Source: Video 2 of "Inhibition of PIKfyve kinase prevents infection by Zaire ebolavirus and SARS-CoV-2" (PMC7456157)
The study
The authors use chimeric vesicular stomatitis viruses (VSV) carrying the envelope proteins of other viruses, and test how small-molecule inhibitors of PIKfyve, an endosomal lipid kinase, affect virus traffic, entry and infection in cultured cells.

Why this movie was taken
It follows virus carrying the Zaire ebolavirus glycoprotein (VSV-MeGFP-ZEBOV, MOI 3) in live human astroglial SVG-A cells. Green is MeGFP, the viral matrix protein fused to eGFP; virus particles appear as green spots. Red is TagRFP-Rab5c, gene-edited into both alleles, marking early endosomes. Both panels have cycloheximide (CHX), which blocks new protein synthesis, so green comes only from incoming particles; the authors score entry by whether MeGFP appears at the nuclear margin. Left: without Apilimod. Right: with 5 µM Apilimod, a PIKfyve inhibitor. Spinning disk confocal, maximum projection of four sections 0.25 µm apart, every 3 s for 3 min, about 6-7 h after infection; the file may repeat frames. No clock or scale bar is visible.

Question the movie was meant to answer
Where are the virus signal and the Rab5c endosomes in each condition, what do they look like, and do the two panels differ?

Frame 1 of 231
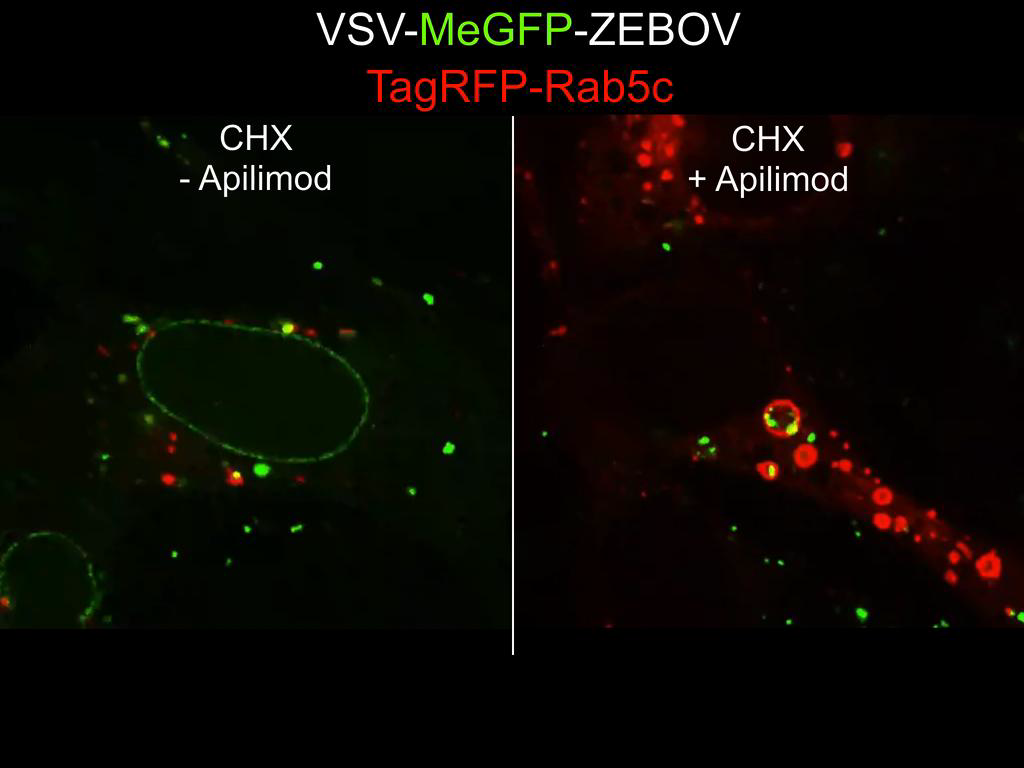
The chimeric virus relies on the host cell's endosomes to get in. From other work, Ebola glycoprotein carries particles through early endosomes to late, NPC1-containing compartments, where proteases trim it and it drives membrane fusion. Fusion frees matrix protein into the cytosol, and some binds nuclear pore complexes. With cycloheximide blocking new synthesis, MeGFP at the nuclear margin therefore reports that incoming particles have fused. PIKfyve converts PI3P to PI(3,5)P2, a lipid endosomes need to mature and to keep their size; the experiment asks whether entry still works without it.

At this point, hours after infection, the untreated cells have already been entered: MeGFP outlines two nuclei in a fine, beaded rim, while Rab5c endosomes remain small and cluster near the nucleus, a few overlapping virus. Other particles remain as separate spots, so not all have released their matrix.

In the Apilimod-treated cell, Rab5c endosomes are swollen, several resolving as rings. The largest holds several virus spots against the inner side of its membrane, and a smaller neighbour holds another. No nuclear rim is visible, so these particles have reached Rab5c compartments but probably have not fused. Many swollen endosomes contain no detectable virus, suggesting the drug, rather than viral cargo, enlarges them.

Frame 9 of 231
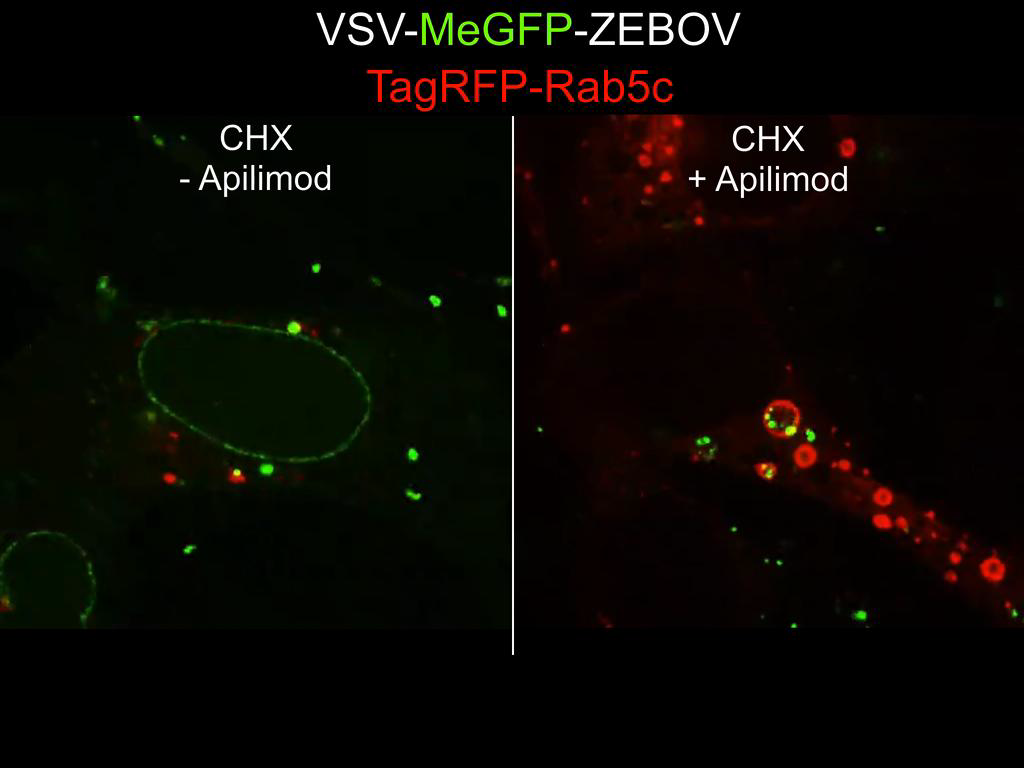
Most of the virus in the largest swollen endosome of the Apilimod-treated cell stays where it is. Over about 12 s its four brightest spots keep their places on or just inside the Rab5c ring, while only fainter MeGFP comes and goes in the lumen. The smaller neighbour behaves differently: its virus shifts, and two spots now lie apart in its lumen. Some particles are therefore probably held at the limiting membrane or packed against it, while others drift in fluid; nothing here shows what holds them. Still no nuclear rim appears, so arrival in these compartments has not visibly led to matrix release.

In the untreated cells the MeGFP rim does not brighten, consistent with matrix protein already bound at nuclear pores. Several small Rab5c endosomes beside the nucleus move or drop out of the imaged sections, while one carrying virus stays put.

In both conditions, many spots without Rab5c jump or vanish between frames. These are probably particles diffusing outside cells; some apparent clusters may be one particle caught in successive sections of the projection, so their disappearance is not evidence of fusion.

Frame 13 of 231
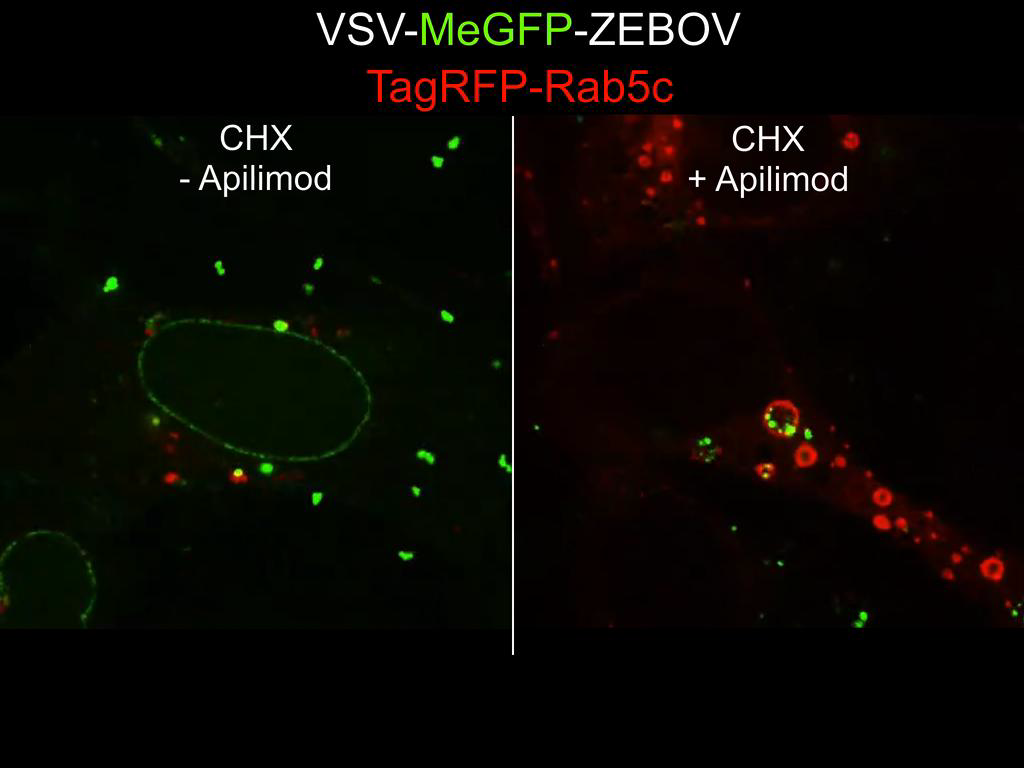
Inside the Apilimod-treated cell, virus stays confined. Over two new time points, about 6 s, the brightest particles in the largest Rab5c endosome keep their places at its wall, while a fainter one beside them comes into view. In the smaller neighbour two separate virus spots persist from step to step, so it probably holds at least two particles. Nearby, in a cluster of MeGFP spots, one bright member stays put while dimmer ones rearrange without dispersing, although Rab5c around it is faint. The cluster probably occupies another swollen endosome that has little Rab5c, perhaps because it is further along in maturation; without a late-endosome marker, this is a guess. If so, Rab5c rings alone undercount the virus-filled compartments. No nuclear rim has appeared.

In the untreated cell, a bright virus spot with slight Rab5c overlap slides along the nuclear margin by about a twentieth of the nucleus's length, while the virus-bearing Rab5c endosome on the opposite side stays put. The moving spot is probably in an endosome carried along the cytoskeleton, but two steps cannot rule out random motion. Its elongated middle image could be movement between sections rather than division. No new matrix release is evident at the beaded rim.

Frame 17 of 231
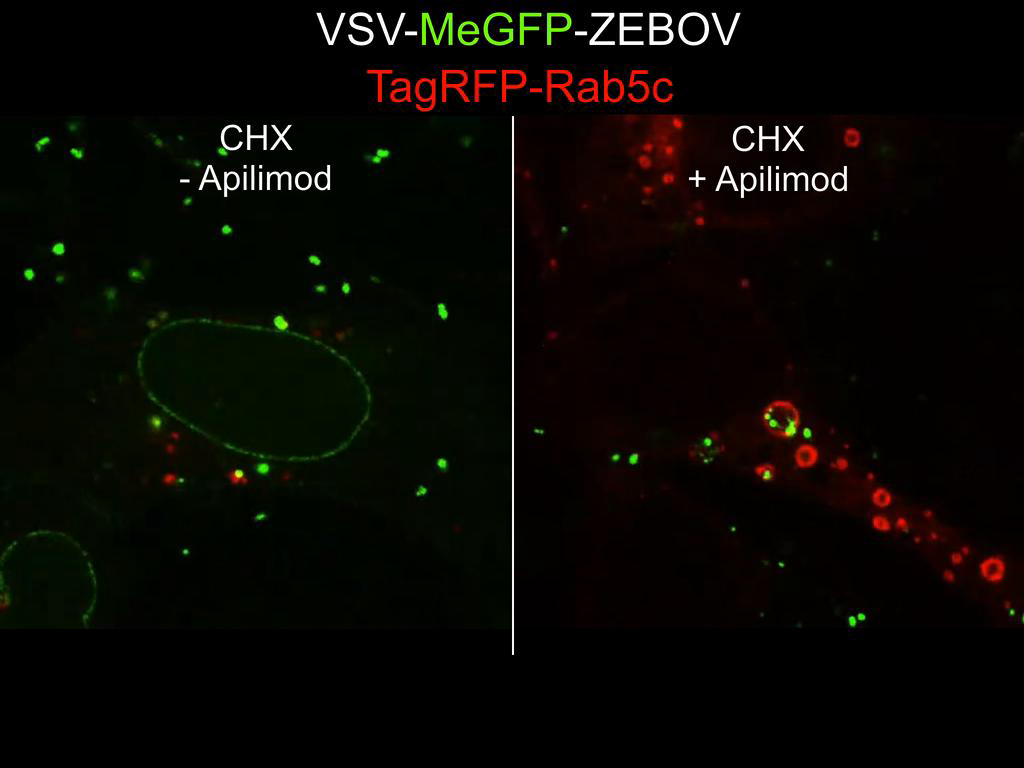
The contrast in mobility now separates confined virus from free virus. In the Apilimod-treated cell, the brightest particles in the largest Rab5c endosome hold their places for another 6 s, with small shifts and fainter MeGFP moving beside them. In the Rab5c-poor cluster one of a pair of bright spots drops out of view, and two spots remain in place at its opposite edges, which supports a second enclosing compartment. Two virus spots appear to one side of that cluster within a single 3 s step. They are more likely particles drifting in from the medium than escapees, and they stay compact, unlike matrix dispersed by fusion. No nuclear rim has formed.

In the untreated cell, a MeGFP spot just outside the nuclear margin, near the small Rab5c endosomes, has been brightening steadily for about 12 s. A virus-bearing structure is probably moving into the imaged sections, since cycloheximide argues against newly made virus. Many Rab5c-negative spots also appear away from the nucleus; their large jumps fit diffusion through the medium.

The virus spot that had slid along the nuclear margin has almost stopped, weakening my suggestion of cytoskeletal transport; intermittent transport or a random step would fit. No new matrix release is evident at the beaded rim.

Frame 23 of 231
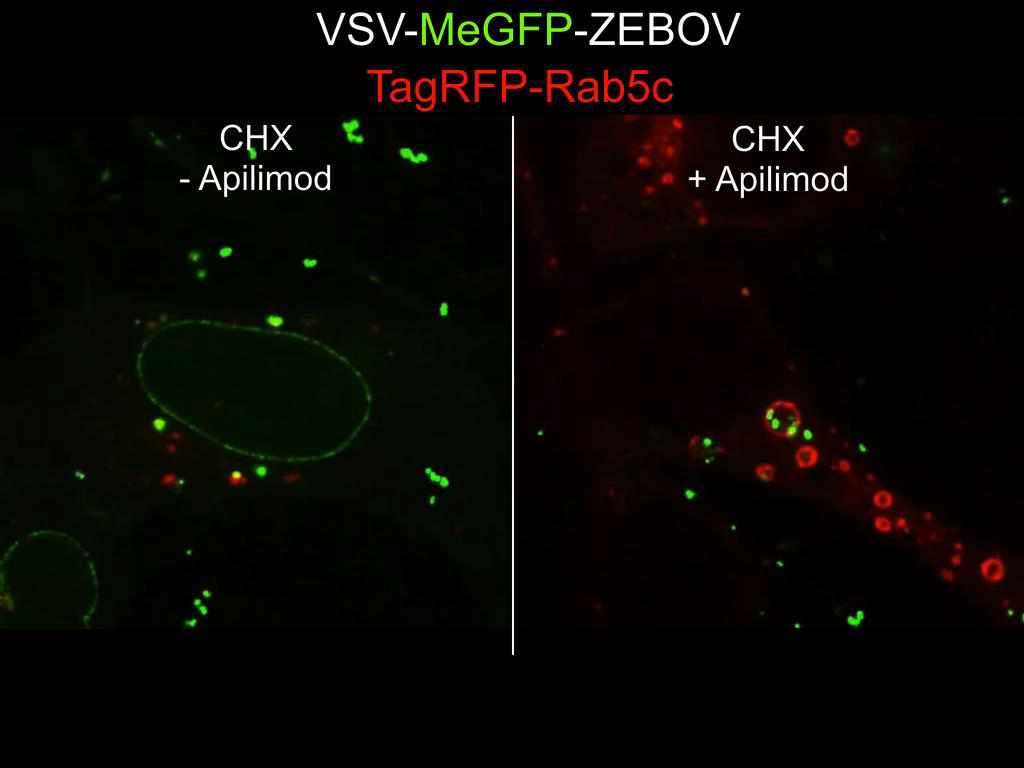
In the Apilimod-treated cell, virus remains caught in swollen endosomes over about 9 s, still with no nuclear rim. The bright particles at the wall of the largest Rab5c endosome stay in place, while fainter ones flicker beside them. Its smaller neighbour loses its bright virus spot within one 3 s step, although its Rab5c membrane persists and a faint MeGFP trace remains. The particle has probably drifted above or below the thin imaged slab within the lumen. Fusion is not excluded, since matrix from one particle would probably be too dilute to see.

Rab5c signal is now clearer beside the MeGFP cluster I called Rab5c-poor. It changes position around the cluster's edge, so small Rab5c vesicles passing alongside or docking explain it at least as well as a patch of Rab5c on the enclosing membrane. Near the edge of the treated nucleus, a small Rab5c endosome with weak MeGFP has come into view, so not all endosomes here are swollen. The two spots that had appeared next to the cluster are gone, as expected for particles drifting through the medium.

In the untreated cell, the virus-bearing Rab5c endosome holds steady and the rim does not brighten, while virus at the nuclear margin shifts only slightly. The spot that had been brightening beside the nucleus reaches full brightness and stays, as expected for a structure that has moved into the imaged sections.

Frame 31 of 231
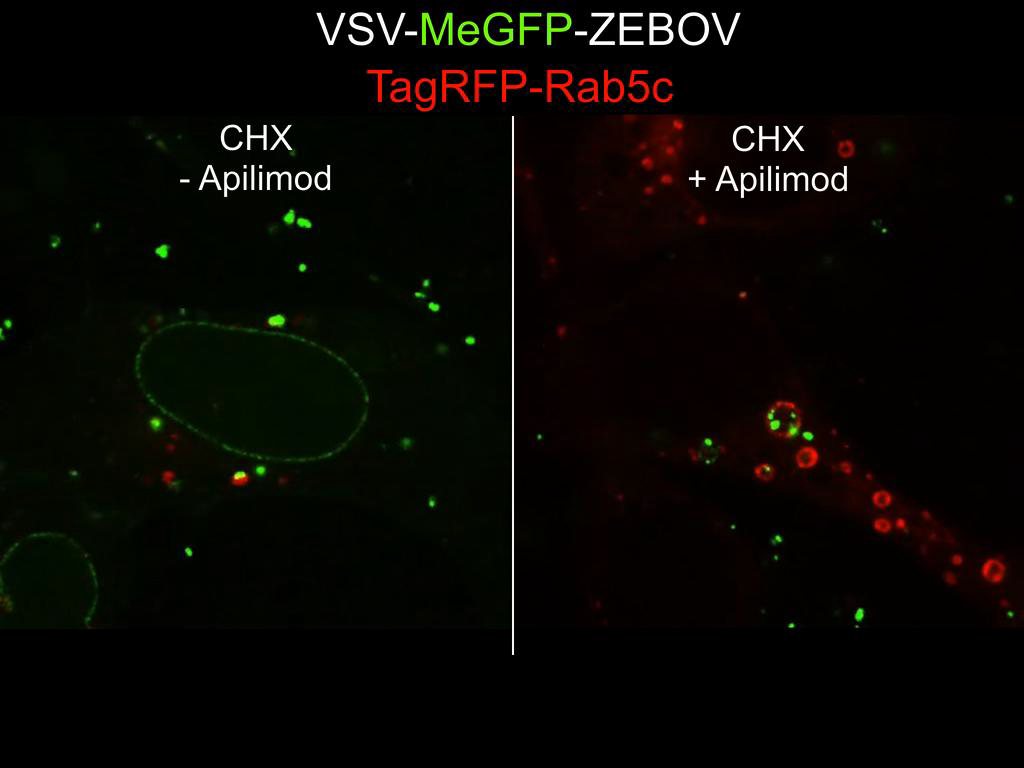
Particles in the Apilimod-treated cell are still trapped, and the smaller Rab5c endosome now shows this more clearly. Over about 12 s its bright virus signal returns inside the same ring, shifts, then dims again. Virus drifting in and out of the imaged sections within a swollen lumen explains this best. Its earlier disappearance was therefore probably not fusion, although a different particle coming into view cannot be excluded. The largest endosome separates two populations: its brightest particles hold at the wall, while several dimmer ones appear across the lumen and along the ring for a step or two and are mostly gone again. Two spots in the Rab5c-poor cluster also keep their places. No nuclear rim forms.

A virus-free swollen endosome in another part of the treated field changes position, so enlargement does not abolish endosome movement.

In the untreated cell, the virus at the nuclear margin alternates between round and elongated without separating, which fits small movements between sections. The virus-bearing Rab5c endosome only jiggles in place, and the MeGFP rim does not brighten. Many Rab5c-negative particles away from the nucleus jump at every step, but two of them barely move. Those two may be stuck to the cell surface or glass, or enclosed in Rab5c-negative compartments.

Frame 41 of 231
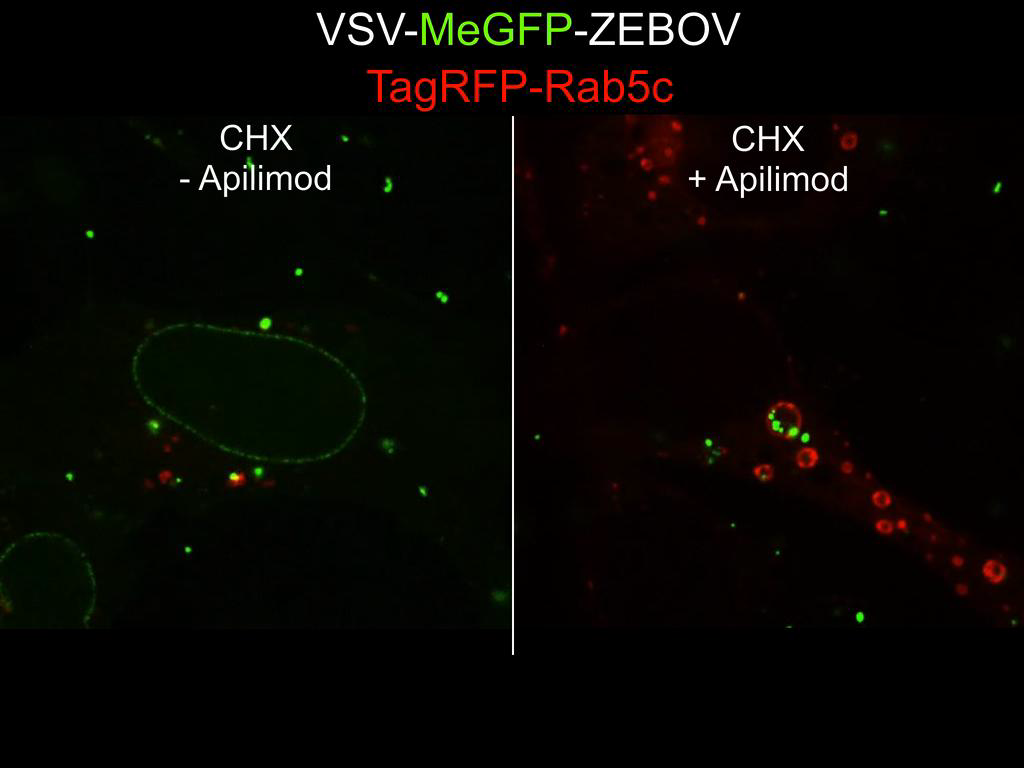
Virus in the Apilimod-treated cell remains corralled for about another 15 s. Loose, dim particles show briefly in the lumen of the largest Rab5c endosome and then leave the imaged slab or join the bright ones, which stay at the wall throughout, while the swollen membrane keeps its outline. Its smaller neighbour repeats the brightening and dimming of virus signal inside a persistent ring, supporting drift in and out of the imaged slab rather than fusion. A compact MeGFP spot just outside the largest ring, present from the start, has edged slightly closer to it and is perhaps in an adjoining compartment with little Rab5c. No nuclear rim forms.

In the untreated cell, virus at the nuclear margin drifts back a little, then moves on along the nucleus in the same direction as its first slide, by more than the nucleus itself drifts. It has now advanced by nearly a tenth of the nucleus's length since the start. Advance with pauses and short reversals fits intermittent transport, which my reading of its earlier stop had weakened; a random walk is still possible. Several particles crowd near it and are gone within two steps, probably passing through the medium above the cell. Neither their departure nor the beaded rim, which does not brighten, indicates new matrix release.

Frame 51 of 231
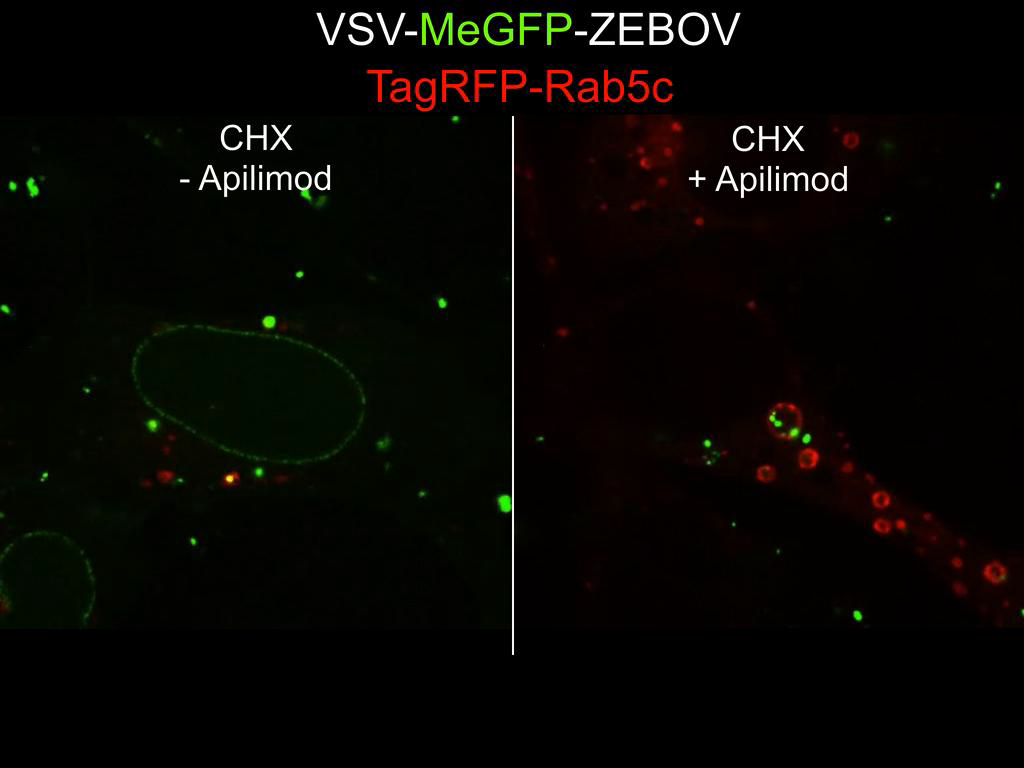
Apilimod-treated endosomes keep holding their virus over about another 15 s, with no MeGFP nuclear rim forming. In the largest Rab5c endosome the bright particles at the wall stay put while dimmer ones come and go around them. Its smaller neighbour loses virus signal, regains it brightly for two time points and loses it again while its Rab5c membrane persists, another cycle that fits drift through a fluid lumen better than repeated fusion.

In the untreated cell, a faint MeGFP patch just off one end of the nucleus flares into a short chain of spots for about three time points, then fades to a similar patch in nearly the same place. One particle or aggregate bobbing into the imaged sections and out again would explain this, the chain being its successive positions; a second particle passing over an out-of-focus one would look similar. The beaded rim does not brighten, so this is not evidence of matrix release. The virus-bearing Rab5c endosome and the virus at the nuclear margin stay nearly in place.

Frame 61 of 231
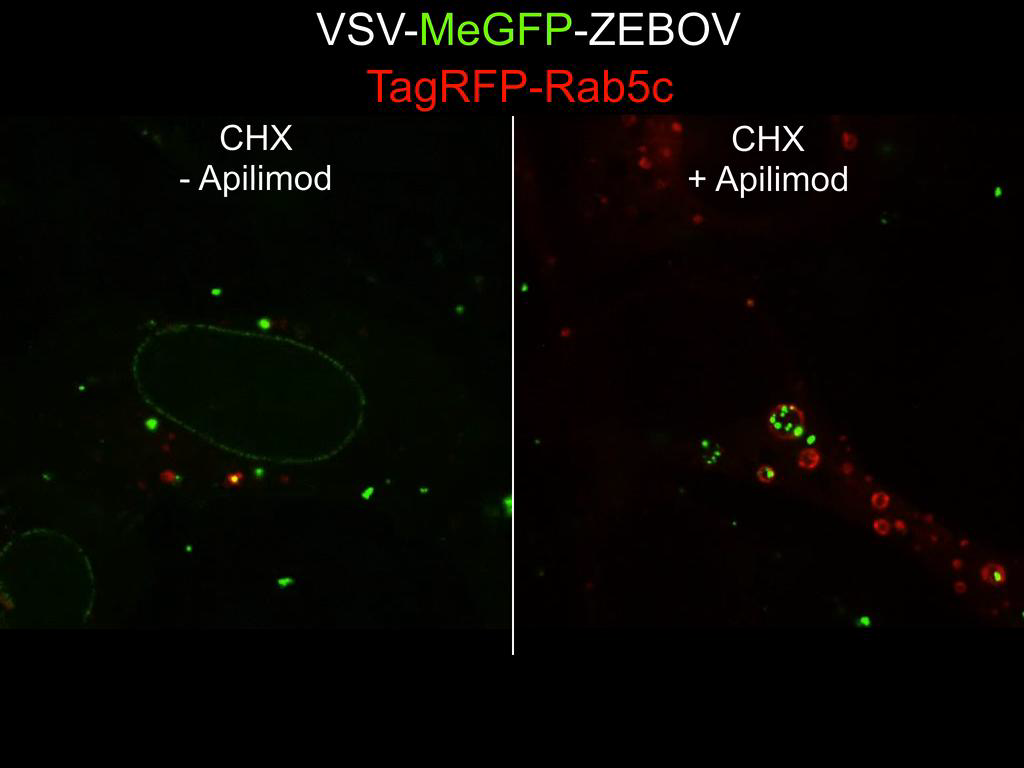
Virus occupies more of the swollen endosomes in the Apilimod-treated cell than one time point reveals. Over about another 15 s, a MeGFP trace at the inner edge of a swollen Rab5c endosome farther out along the cell brightens into a strong spot and persists, where I had seen no clear virus. A particle already in the lumen probably drifted into the imaged slab, though recent delivery is possible, so my count of virus-free endosomes was probably too high. The smaller endosome regains its bright spots. The largest goes from about three resolved spots to about seven; the bright ones are still at the wall, and the added ones are dimmer particles spread around the lumen. Still no nuclear rim forms.

In the untreated cell, the MeGFP patch off the end of the nucleus sharpens into a spot, then moves progressively away over several steps. A particle drifting over the cell would fit, as would transport in a Rab5c-negative vesicle or several particles passing in turn. The beaded rim does not brighten and the virus-bearing Rab5c endosome changes little, so no new matrix release is evident.

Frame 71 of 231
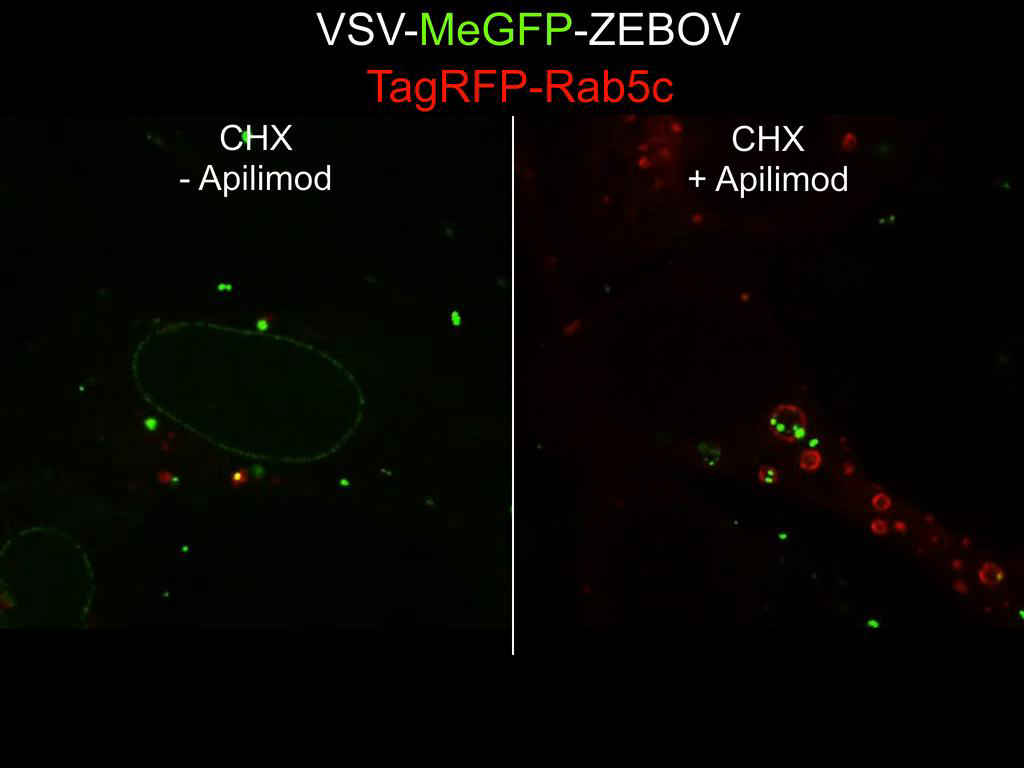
Virus in the Apilimod-treated cell keeps roaming within its swollen endosomes without visible escape, but not all of it roams. Over about 15 s the loose particles in the largest Rab5c endosome disappear from view and leave much of its lumen empty, while the bright spots at opposite parts of the wall remain where they have been since the start. In its smaller neighbour, one virus spot becomes a short arc along the inner edge, then two spots, as it had shown in the opening seconds; it probably holds at least two particles, although one particle caught at different positions in successive sections could look the same. In the endosome farther out, the MeGFP spot dims, recovers and dims again, consistent with drift in and out of the imaged slab. The bright member of the Rab5c-poor cluster blurs out of view after long holding its place, while smaller ones remain. None of this dimming brings a nuclear rim, so none of it shows fusion.

In the untreated cell, the virus-bearing Rab5c endosome holds steady and the beaded rim does not brighten. Several off-cell particles now linger, alternating between single spots and pairs, which favours slow local diffusion sampled across sections over repeated division or clustering.

